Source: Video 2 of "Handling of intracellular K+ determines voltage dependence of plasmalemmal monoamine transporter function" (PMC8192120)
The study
The authors compare the human transporters for dopamine (DAT), norepinephrine (NET) and serotonin (SERT) expressed in HEK293 cells. They measure currents and the fluorescent substrate APP+ in single cells under voltage control, and test how ions inside the cell and membrane voltage affect transport.

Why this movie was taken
It belongs to the basic description of the APP+ fluorescence signal, which the photomultiplier used elsewhere cannot resolve in space. HEK293 cells stably expressing DAT are imaged by epifluorescence (40x water objective, 435 nm excitation). The only signal, shown in orange, is APP+; such dyes fluoresce weakly in water and more strongly in hydrophobic surroundings. No separate organelle or membrane marker is described. 30 µM APP+ was superfused for 15 s real time, from 2 s to 4 s of the accelerated video, then removed from the bath. Images were taken every 250 ms; single panel, no printed clock or scale bar.

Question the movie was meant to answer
Where in the field does APP+ fluorescence appear, and how does it change during and after application?

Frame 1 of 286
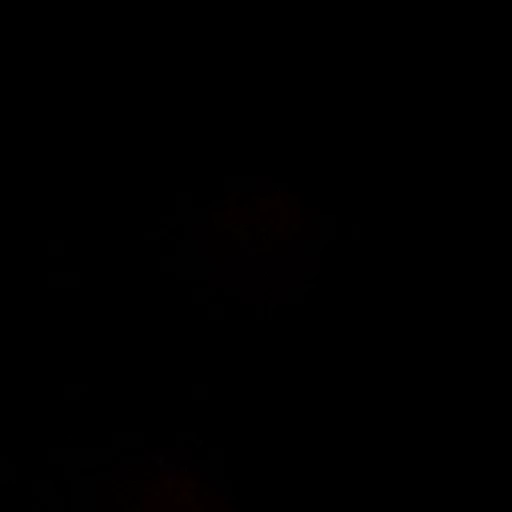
These HEK293 cells stably express the human dopamine transporter, DAT, in their plasma membrane. DAT normally alternates between outward- and inward-facing states, using the inward Na+ gradient, with Cl- as co-substrate, to carry dopamine into the cell. Here it will be offered APP+, a fluorescent cationic substrate related to MPP+. Because APP+ glows weakly in water and more strongly in hydrophobic surroundings, the signal will report where the dye finds a favourable environment as well as how much has entered. The 15 s pulse will test whether it stays at the surface, where it may bind DAT or membrane, or reaches the interior, and whether it remains there after washout.

At this point the cells have not yet been given APP+, and they are almost dark. Only strong brightening reveals one whole cell and part of a second at the field's edge, against a bath with essentially no signal. Their faint glow is uneven, strongest toward one side of the whole cell, with no continuous rim at the membrane. It is probably autofluorescence, for example from mitochondrial flavins, which absorb near this excitation, although dye left from an earlier exposure is possible. The patchiness is too close to the recording's floor to assign to an organelle, so this frame serves mainly as the baseline for uptake.

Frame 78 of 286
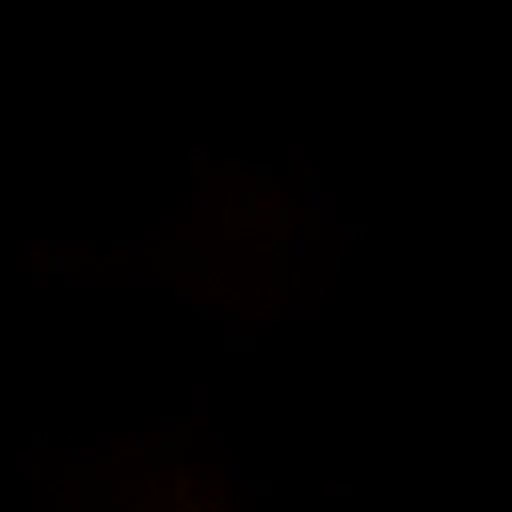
APP+ reaches the cells about 4.25 s after the nominal start of the pulse. Until then their faint glow only fades slightly, as bleaching autofluorescence would; then, within a single 250 ms interval, both cells brighten across their full footprint. So sharp an onset points to late solution exchange rather than slow uptake. The surrounding 30 µM dye stays below the recording's black level, so the bath cannot show its own arrival. The baseline glow had marked only part of the first cell, which is in fact spread, with short protrusions and a long process that now also lights up.

This early signal probably combines APP+ bound at the surface, to DAT or to lipid, with the first molecules carried inside. The lit process favours a large surface share, because thin extensions have much membrane and little volume. No sharp rim appears, but epifluorescence projects the upper and lower membranes onto the cytoplasm, so its absence does not prove entry. The second cell's brightest patch was already brightest at baseline, so it is weak evidence for organelle accumulation.

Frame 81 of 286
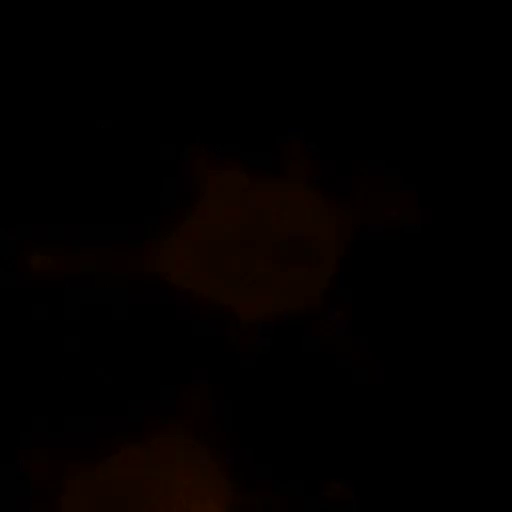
APP+ is now building up inside the cells rather than only coating them. In about 0.75 s both cell bodies brighten several-fold, though coarse coding of the darkest frames may exaggerate the step, and the surrounding bath stays dark. The thin process of the first cell, at first nearly as bright as the body, gains much less along its shaft. Dye bound only to membrane should rise in both together, so the growing share in the thick body fits substrate that DAT has carried into the cytoplasm.

The first cell's interior also becomes uneven: a broad central area lags, and a smaller, darker patch emerges beside it. Surface dye would cover these areas too, so the contrast points to intracellular dye that is sparse or dim there. The broad area could be nucleus and the patch a vacuole, but without a marker neither is certain. The bright cytoplasm probably includes APP+ bound to internal membranes, perhaps mitochondria, whose negative potential attracts cations, but no individual organelles are resolved.

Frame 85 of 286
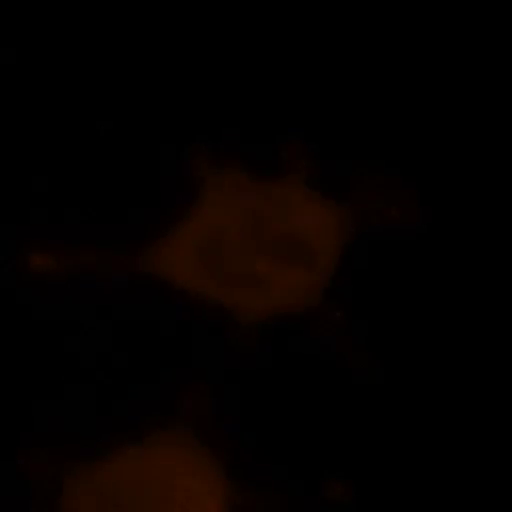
DAT is probably still loading the cells: over about 1 s, with dye still present, both cell bodies come close to doubling in brightness, step by step and without a plateau, while the bath stays dark. Surface binding alone should level off once the bath concentration is steady, although slow dye wash-in could prolong it.

The first cell's process also gains, by about 40% along its shaft and more at its tip, but its share relative to the body keeps shrinking. Thinness alone does not explain this, because uptake per area of membrane could feed it as well as the body. More likely, its first jump was largely surface dye and the slower gain is uptake, while APP+ that enters drains into the body or glows more strongly on membranes there; sparse DAT in the process is another possibility.

Brighter cytoplasm now outlines the first cell's broad, dim centre and the neighbouring darker oval, favouring a nucleus and perhaps a vacuole. A bright spot and band persist between and beside them, probably membrane-rich cytoplasm such as clustered mitochondria, though thicker cytoplasm would look similar. The second cell fills more evenly as its dimmer side gains, weakening the case for a special organelle there.

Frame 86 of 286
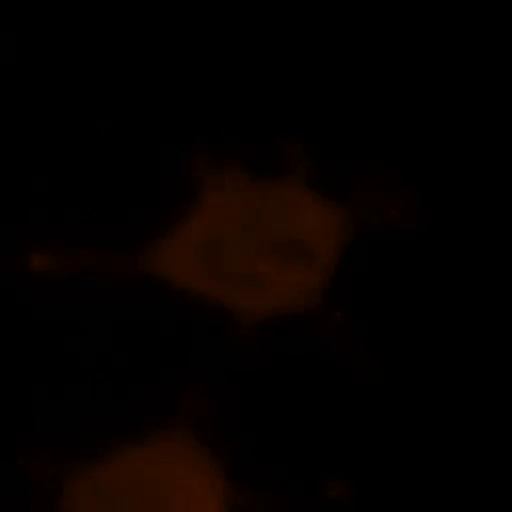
DAT is probably still loading the cells, about 2 s after APP+ reached them. Over this single 250 ms step both cell bodies brighten by about a tenth, as much as in each of the steps just before, so uptake continues without a pause; the process shaft and the bath show no clear gain.

The first cell's dim central region looks smaller and more broken up, while the neighbouring oval stays darkest. APP+ may be gaining above, below or within a nucleus, since epifluorescence adds cytoplasmic light from those depths, and a small cation could also pass through nuclear pores. But the change is patchy and close to the recording's coarse brightness steps, and the centre's brightness relative to the cytoplasm has not changed, so it is not evidence of nuclear entry. The oval's persistence still fits a compartment that APP+ enters poorly or in which it glows weakly, such as a vacuole.

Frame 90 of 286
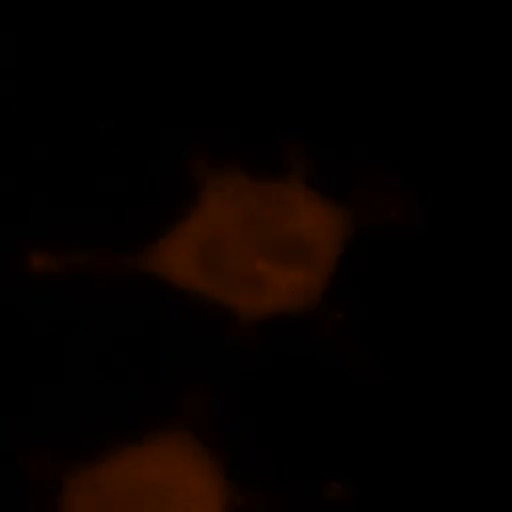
DAT is probably still loading APP+ into the cells about 3 s after dye reached them. Over this second both cell bodies brighten steadily, only a little more slowly than before, and the bath stays dark. The first cell's process keeps gaining too, by about a quarter, mainly at its tip and where it joins the body, so it is not cut off from dye, although its shaft still lags.

Inside the first cell, the spot and band beside the dark oval stand out again as cytoplasm brightens around them. Their return in the same place favours fixed, membrane-rich cytoplasm, where mitochondria could concentrate the cation, but thicker cytoplasm remains possible. The broad dim centre is also clearer, so its earlier break-up was probably coarse coding rather than dye entering a nucleus. The oval brightens in step with the cytoplasm and remains dimmest, perhaps because most of its light comes from loaded cytoplasm above and below it.

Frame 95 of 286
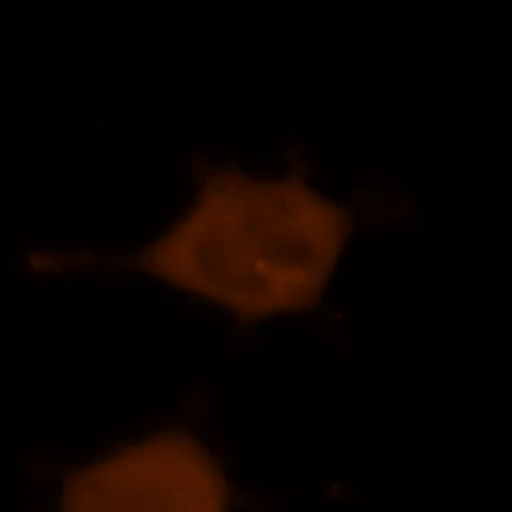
DAT probably keeps loading APP+, about 4.25 s after dye reached the cells, but net uptake is slowing gently: both cell bodies brighten by nearly 30% through this 1.25 s, at about three quarters of the rate seen some 2 s earlier, with no plateau and a bath that stays dark. A sustained climb fits transporters cycling repeatedly, with internal binding sites still unfilled, better than a surface layer that has already equilibrated. The first cell's process, including its tip, gains only about half as much in proportion, so the body takes a growing share.

Inside that cell, the spot and band beside the dark oval brighten along with the surrounding cytoplasm and stay in place, consistent with APP+ held on clustered membranes, possibly mitochondria. The broad dim centre now looks more like a dim arc along its outer and lower side, with a brighter middle. That could be a nucleus with loaded cytoplasm above or below it, or dye bound within it; this view cannot separate them. The oval remains dimmest, gaining only in proportion to the cytoplasm.

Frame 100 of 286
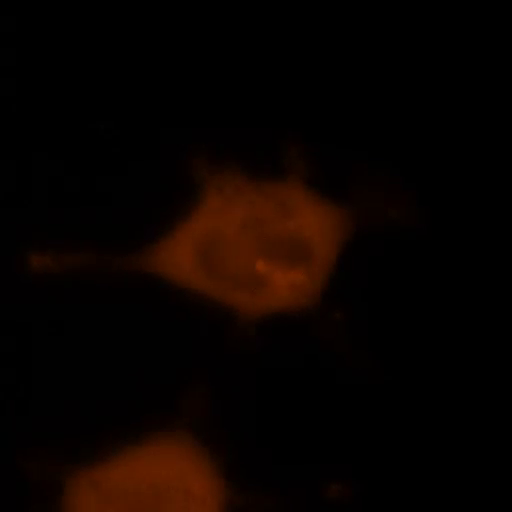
DAT probably continues to load both cells about 5.5 s after dye reached them, but more slowly. Their bodies brighten by another step over this 1.25 s without a plateau, at about two thirds of the rate in the first 2 s, while the bath stays dark. From other work, each DAT cycle brings in Na+ and net positive charge, which could depolarise the cell and slow further uptake. The slowing is compatible with such a brake, but also with return of dye through DAT as it builds up inside or with bright binding sites filling; fluorescence is only an indirect measure of the transport rate.

In the first cell, the spot and band beside the dark oval gain more brightness than the cytoplasm around them and stay in place. This fits APP+ collecting on clustered membranes, possibly energised mitochondria, but a thicker region filling in proportion would also gain more in absolute terms. The oval and the dim arc around the broad centre persist, so whatever keeps them dim has not been overcome by continued loading. The process shaft shows at most a slight gain, and the body still takes most of the new signal.

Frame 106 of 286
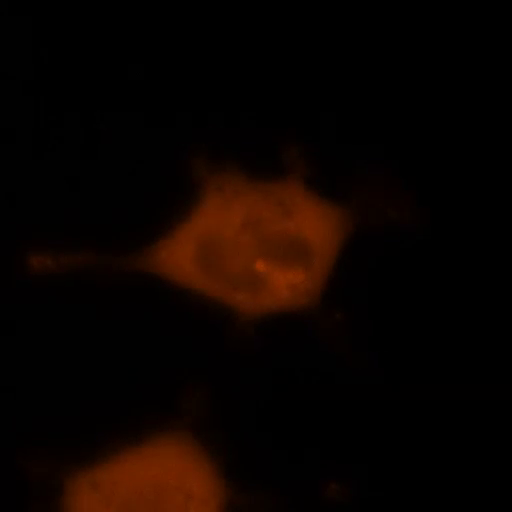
DAT probably goes on loading both cells about 7 s after dye reached them. Over this 1.5 s their bodies brighten by another modest step, in small increments with no plateau, while the bath stays dark. If much of the APP+ entering is bound to internal membranes, the free dye in the cytosol would stay lower, leaving less substrate for DAT to carry back out. That could help sustain net uptake, though fluorescence cannot separate bound from free dye.

In the first cell, the spot beside the dark oval becomes more compact and distinct, and the band keeps pace without spreading. This fits dye held on fixed, membrane-rich structures, possibly mitochondria, although individual organelles are still unresolved. The oval brightens nearly in proportion, staying at about four fifths of the cytoplasm, and the dim arc around the broad centre also persists. So much of their light probably comes from loaded cytoplasm above or below them, while the regions themselves hold less APP+ or give it a less favourable environment. The process shaft gains slowly, at roughly the same proportion as the body.

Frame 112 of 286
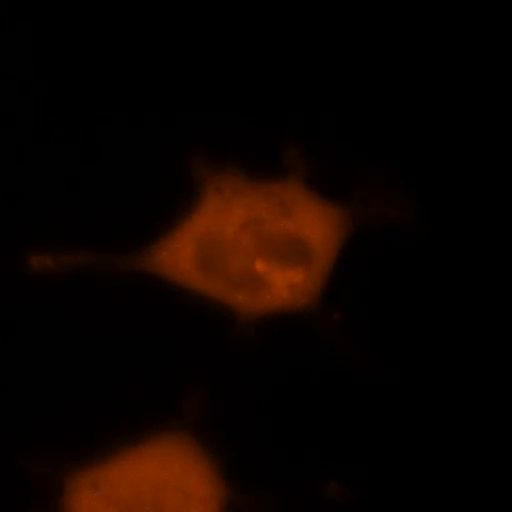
DAT probably still loads both cells about 8.5 s after dye reached them. Over this 1.5 s their bodies brighten by another small, gradual step without a plateau, at about half the rate of the first 2 s, while the bath stays dark and the process gains more slowly than the body.

In the first cell, the spot and band now form a nearly continuous bright cluster between the broad dim centre and the dark oval. Mitochondria are a good candidate, because a fluorescent relative of MPP+ collects in them in other cells (PMC6107127), but thick cytoplasm would still explain this cluster. Acid trapping in lysosomes is less likely, since APP+ carries a permanent charge and cannot be trapped by picking up a proton. Faint specks also emerge near the lower edge and the base of the process, perhaps small dye-binding organelles, but they are barely resolved.

The oval keeps the same share of cytoplasmic brightness, though its edge is clearer. A vacuole is still possible, but a second nucleus or nuclear lobe would also exclude membrane-bound dye.

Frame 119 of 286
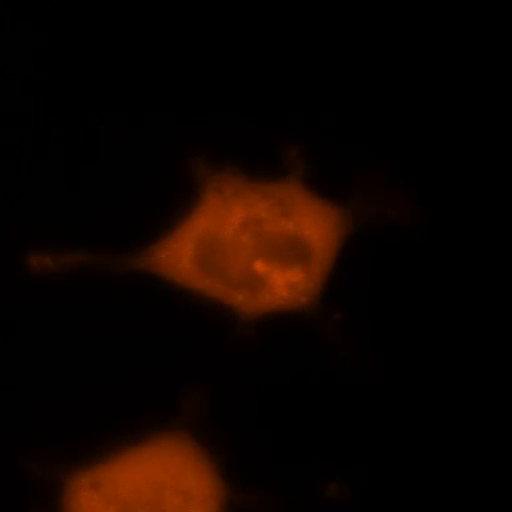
DAT probably keeps loading both cells at about 14.75 s, essentially the nominal end of the pulse but only about 10 s after APP+ reached them. Their bodies brighten by another small, gradual step over 1.75 s, with no clear plateau, while the bath stays dark and the process shaft hardly gains.

Inside the first cell, APP+ is becoming more clearly compartmentalised. The bright cluster beside the dark oval now shows lobes and grains, and fixed specks stand out near the lower edge, the base of the process and above the oval. This strengthens the case for dye held on or in many small organelles, since thicker cytoplasm alone would not produce such grains. Mitochondria remain the leading guess, but the grains' identity is unproven. The oval and the dim arc around the broad centre stay dimmer. The second cell stays mostly even, perhaps because its organelles are out of focus.

If solution exchange is as late at the end of the pulse as it was at the start, dye should remain around the cells for about 4 s more. Only then can retention be tested: loosely bound surface dye should leave quickly, whereas organelle-bound dye should persist longer.

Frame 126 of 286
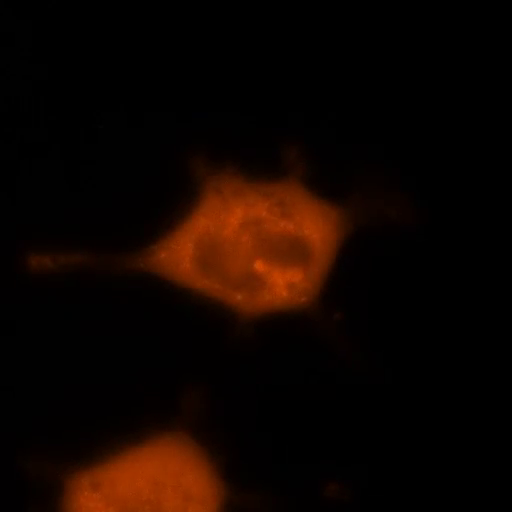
The cells are still gaining APP+ about 1.5 s after the nominal end of the pulse. Both bodies brighten by another small, gradual step over 1.75 s, with no drop marking washout. The likeliest reason is that dye still surrounds them: their signal also lagged the nominal start, so solution exchange is probably delayed and DAT may still be loading. Dye already inside could also brighten as it moves from watery cytosol onto membranes, so this is not yet a retention test. The dark bath cannot settle it, since it stayed dark even with dye present.

Compartmentalisation spreads beyond the main cluster. In the first cell, more specks and a few short streaks emerge above the oval and near the base of the process. Grains also appear near one edge of the second cell, so its earlier evenness did not mean it lacks such compartments. The streaks would suit mitochondria, but remain barely resolved. The oval and dim arc still lag, and the process hardly changes.

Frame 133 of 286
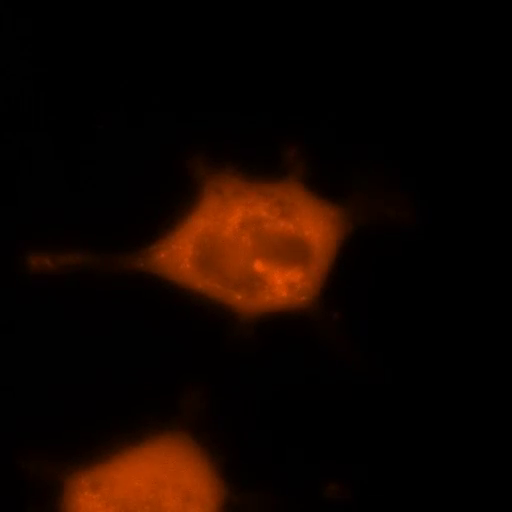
DAT is probably still loading both cells, now about 3.25 s after the nominal end of the pulse. Their bodies brighten by another gradual step over 1.75 s, without a plateau or fall. The diffuse cytoplasm rises along with the grains, which argues against dye merely moving from cytosol to organelles, although unresolved internal membranes such as ER could contribute to that glow. The thin process, where surface dye should be most exposed to washout, does not dim either. Delayed solution exchange is therefore the simplest explanation: the rise also began about 4.25 s late, so the cells have so far had less than 14 s of the 15 s of dye.

The first cell's cluster and specks brighten in place and become more distinct, including near the base of the process and at its tip. The second cell's grains also sharpen. Fixed compartments are thus still gaining APP+, consistent with mitochondria but not proof of them. The oval and dim arc remain dimmer than the cytoplasm but rise with it.

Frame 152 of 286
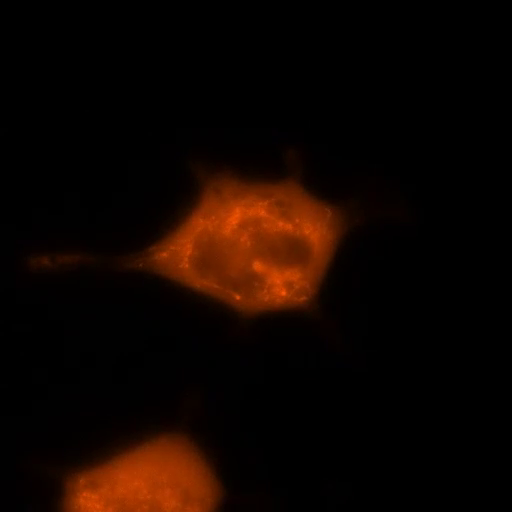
Washout reaches the cells, and loading turns into loss. Both peak about 4.25 s after the nominal end of the pulse, the same lag as at its start, so they had dye for about 15 s and solution exchange was simply late. By 3.75 s after the peak each cell has lost about 12% of its total signal, and the haze, broad centre and dark oval of the first cell have dimmed. Its process loses about 15% within the first second and 25% in all, roughly three times and twice the whole cell's loss, as expected if loosely held surface dye leaves fastest. The spot and band beside the oval fade by about a tenth, like the haze, so they look more like thick or out-of-focus cytoplasm than an organelle cluster.

The sharp grains, by contrast, form short threads and networks around the dim regions, along the lower edge and near the process base, and the second cell's grains also stand out more. Some gain slightly while the haze falls, so uniform bleaching or loss of background alone is not enough. Free APP+ is probably moving from cytosol into these compartments, with some perhaps leaving through DAT working in reverse. The threads strengthen the case for mitochondria, whose negative interior would draw in the cation, but without a marker this remains inference.

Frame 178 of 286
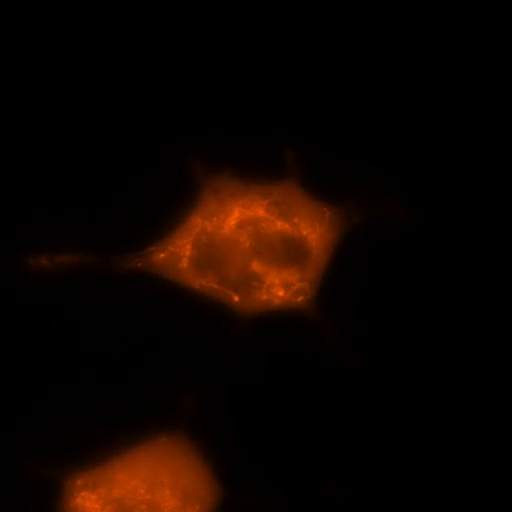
APP+ is now being redistributed and mostly retained, while some signal is still lost. By about 14.5 s after the nominal end of the pulse, diffuse signal in both bodies has fallen slowly and modestly, while the thread-like compartments hold their brightness. Bleaching could contribute to the fading, but it should dim the threads too unless they keep gaining dye. Free APP+ is therefore probably still moving from cytosol into them. This cannot be the whole account: each cell's total signal falls about 8% in this interval, whereas transfer onto membranes where the dye glows more should not lower it, so some dye probably leaves or bleaches. Export should be slow, since a permanent cation crosses lipid poorly and the inward Na+ gradient and negative membrane potential oppose it through DAT.

In the first cell, grains along the lower edge now resolve into a continuous curved thread, and loops and branches appear in the main cluster and above the oval, while the spot beside the oval keeps fading with the haze. Such tubules fit mitochondria better than round lysosomes, although some ER is not excluded. They skirt both dim regions, which strengthens the idea of two nuclei or one lobed nucleus, with the vacuole less likely. Grains also persist in the second cell and near the process tip.

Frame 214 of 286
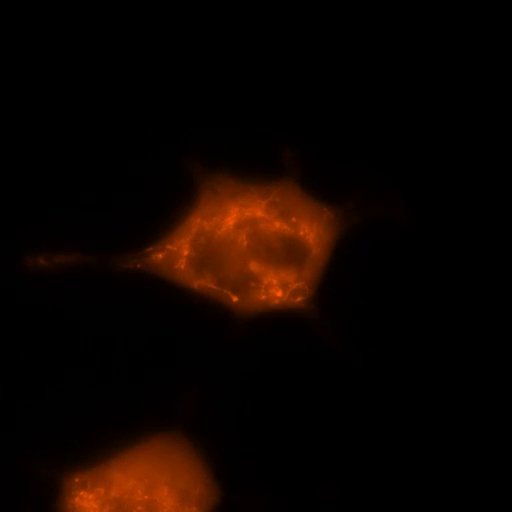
The cells are holding on to their APP+ in organelles that are themselves moving. By about 23.5 s after the nominal end of the pulse, diffuse signal has fallen only slightly further in both bodies, while the first cell's threads stay bright. Loss is therefore slow, and bleaching may account for part of it. Little dye seems to leave through DAT, although the slight fade cannot rule out slow export.

Over these 9 s, the first cell's threads change shape: the hook beside the main cluster curls into a nearly closed loop, the branch above the oval reaches further outward, and a compact spot separates visually from the network nearby. The lower-edge thread and its bulbous end barely shift. Calling these compartments "fixed" earlier held only over shorter intervals. Such flexing suits mitochondria, probably moved along the cytoskeleton, but ER tubules also remodel, and focus drift could contribute. The dye travels with these structures, as expected if it is bound to or trapped in them.

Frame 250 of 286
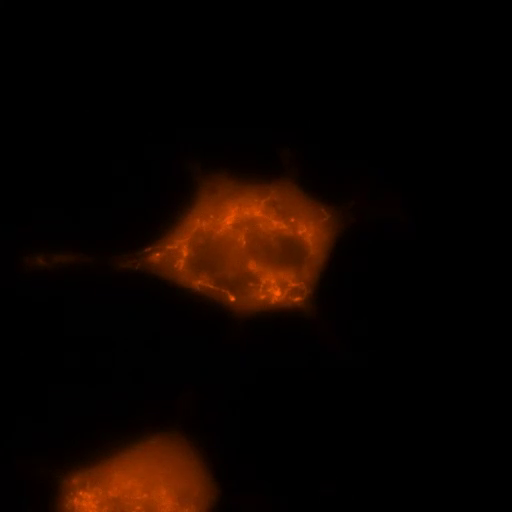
The cells are still retaining their APP+ about 32.5 s after the nominal end of the pulse. Total signal falls only 3 to 4% over these 9 s, while the first cell's threads stay bright and distinct. Even if bleaching causes none of that fade, net loss is more than ten times slower than loading was. Most dye is probably bound or held in organelles, leaving little free substrate for DAT to export.

The dye-bearing network keeps remodelling. The loop beside the main cluster becomes flatter and more angular, the brightest grain in that cluster puts out a short arm toward the cell edge, and the side arm of a short thread near the far corner moves to its outer end, turning a T shape into a sharp V. The branch above the oval keeps its base, with only its faint outer part varying. Local rearrangement of single threads while their neighbours hold position suits mitochondria, and ER also remodels in other cells; focus drift could explain some of the sharpening. The dim centre and oval do not fill, so retained dye is not visibly spreading into these possible nuclear regions.

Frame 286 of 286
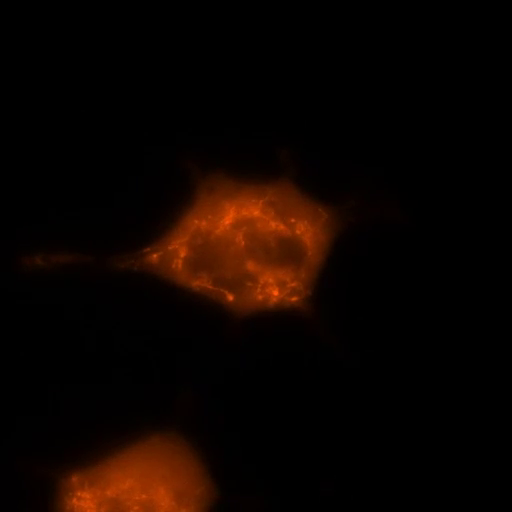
The cells end the recording still holding most of their APP+, about 41.5 s after the nominal end of the pulse. Total signal in each is about 72% of its peak and only 1 to 3% lower than 9 s earlier, and the organelle network stays bright, so DAT exports little over this time. Dye bound or trapped in organelles is probably poorly available to it.

The network continues to remodel locally. In the first cell, the loop beside the main cluster changes shape and encloses a smaller gap but stays recognisable as a loop, the V-shaped thread near the corner parts briefly at its bend and joins again, and a compact clump between that thread and the oval opens into a small ring. The lower-edge thread and the branch above the oval stay largely in place. Single threads reshaping while their neighbours hold position favours organelle movement over whole-cell drift, although changes in depth could contribute. Mitochondria remain the best candidate, with some ER possible. The dim centre and oval still do not fill, consistent with nuclear regions but unproven. APP+ thus ends mainly inside the cells, unevenly distributed, rather than as a surface coat.

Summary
DAT normally uses the inward Na+ gradient to carry dopamine into the cell. Here it probably carries APP+ instead: in the study's companion recording, an untransfected HEK293 cell given the same pulse brightened by only about a third over its own faint glow, partly with the bath, and lost this afterwards. Before the pulse both DAT cells were almost dark. They stayed at baseline until about 4.25 s after the nominal start, then lit up within one 250 ms interval. They brightened for 15 s without a plateau, although the rate fell by about half. Early signal may include surface-bound dye, but the cell bodies soon outgained the thin process, which fits accumulation inside.

From about 13 s after the nominal start, APP+ stood out in specks, besides a perinuclear-looking cluster. Brightening ended about 4.25 s after the nominal end, the same lag as at the start, so solution exchange was simply late. Signal then fell, fastest in the process, while grains and threads sharpened, so free dye was probably moving from cytosol into organelles, most likely mitochondria, with some loss from the cell or bleaching. Both cells kept about 72% of their peak signal to the end, 41.5 s after the nominal pulse, while the threads remodelled. Dye held in organelles would be poorly available for DAT to export.

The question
APP+ fluorescence appears in the cells, while the bath stays dark even with dye present; the dye is weak in water, and its glow falls below this recording's black level. Fluorescence rises while dye is present, first as diffuse cytoplasmic signal (frames 78 to 106), then also in a cluster and grains (112 to 137). After removal the signal falls by about 12% in the first 4 s and then more and more slowly, while thread-like compartments stay bright (152 to 286). Two regions of the first cell remain dim, brightening only in proportion to the cytoplasm, and no continuous membrane rim appears.

The movie answers clearly at the level of whole cells and broad pattern, but only partly within them. Without markers the compartments are unnamed, epifluorescence cannot exclude a surface contribution, and brightness mixes dye amount with its surroundings.

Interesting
1. Threads sharpen and hold or gain signal while the cytoplasmic haze fades (frames 137 to 178), then bend and reshape locally. Mitochondria may act as a sink for APP+, limiting its return through DAT; a fluorescent relative of MPP+ overlaps a mitochondrial dye in other cells (PMC6107127). The first bright spot and band fade with the haze, so they are probably thick or out-of-focus cytoplasm instead. I am fairly confident of redistribution and moderately confident of mitochondria. Test: co-image a mitochondrial and an ER marker, then depolarise mitochondria with FCCP while clamping the plasma membrane voltage.

2. The first cell's process jumps early, then gains far less than its body, and after washout loses a larger share at once (15% in 1 s against about 5% for the whole cell). Surface-bound dye probably explains the fast parts; sparse DAT, fewer dye-binding organelles or drainage into the body could explain the slow gain. The kinetics are clear, but their cause is uncertain. Test: tagged DAT with confocal imaging and a volume dye, and local APP+ application.

3. Two dim regions persist, with threads skirting them. They may be two nuclei or one lobed nucleus, suggesting that nuclei lack APP+-binding membranes; a vacuole is possible for the oval. Confidence is moderate. Test: a DNA stain with confocal sections.

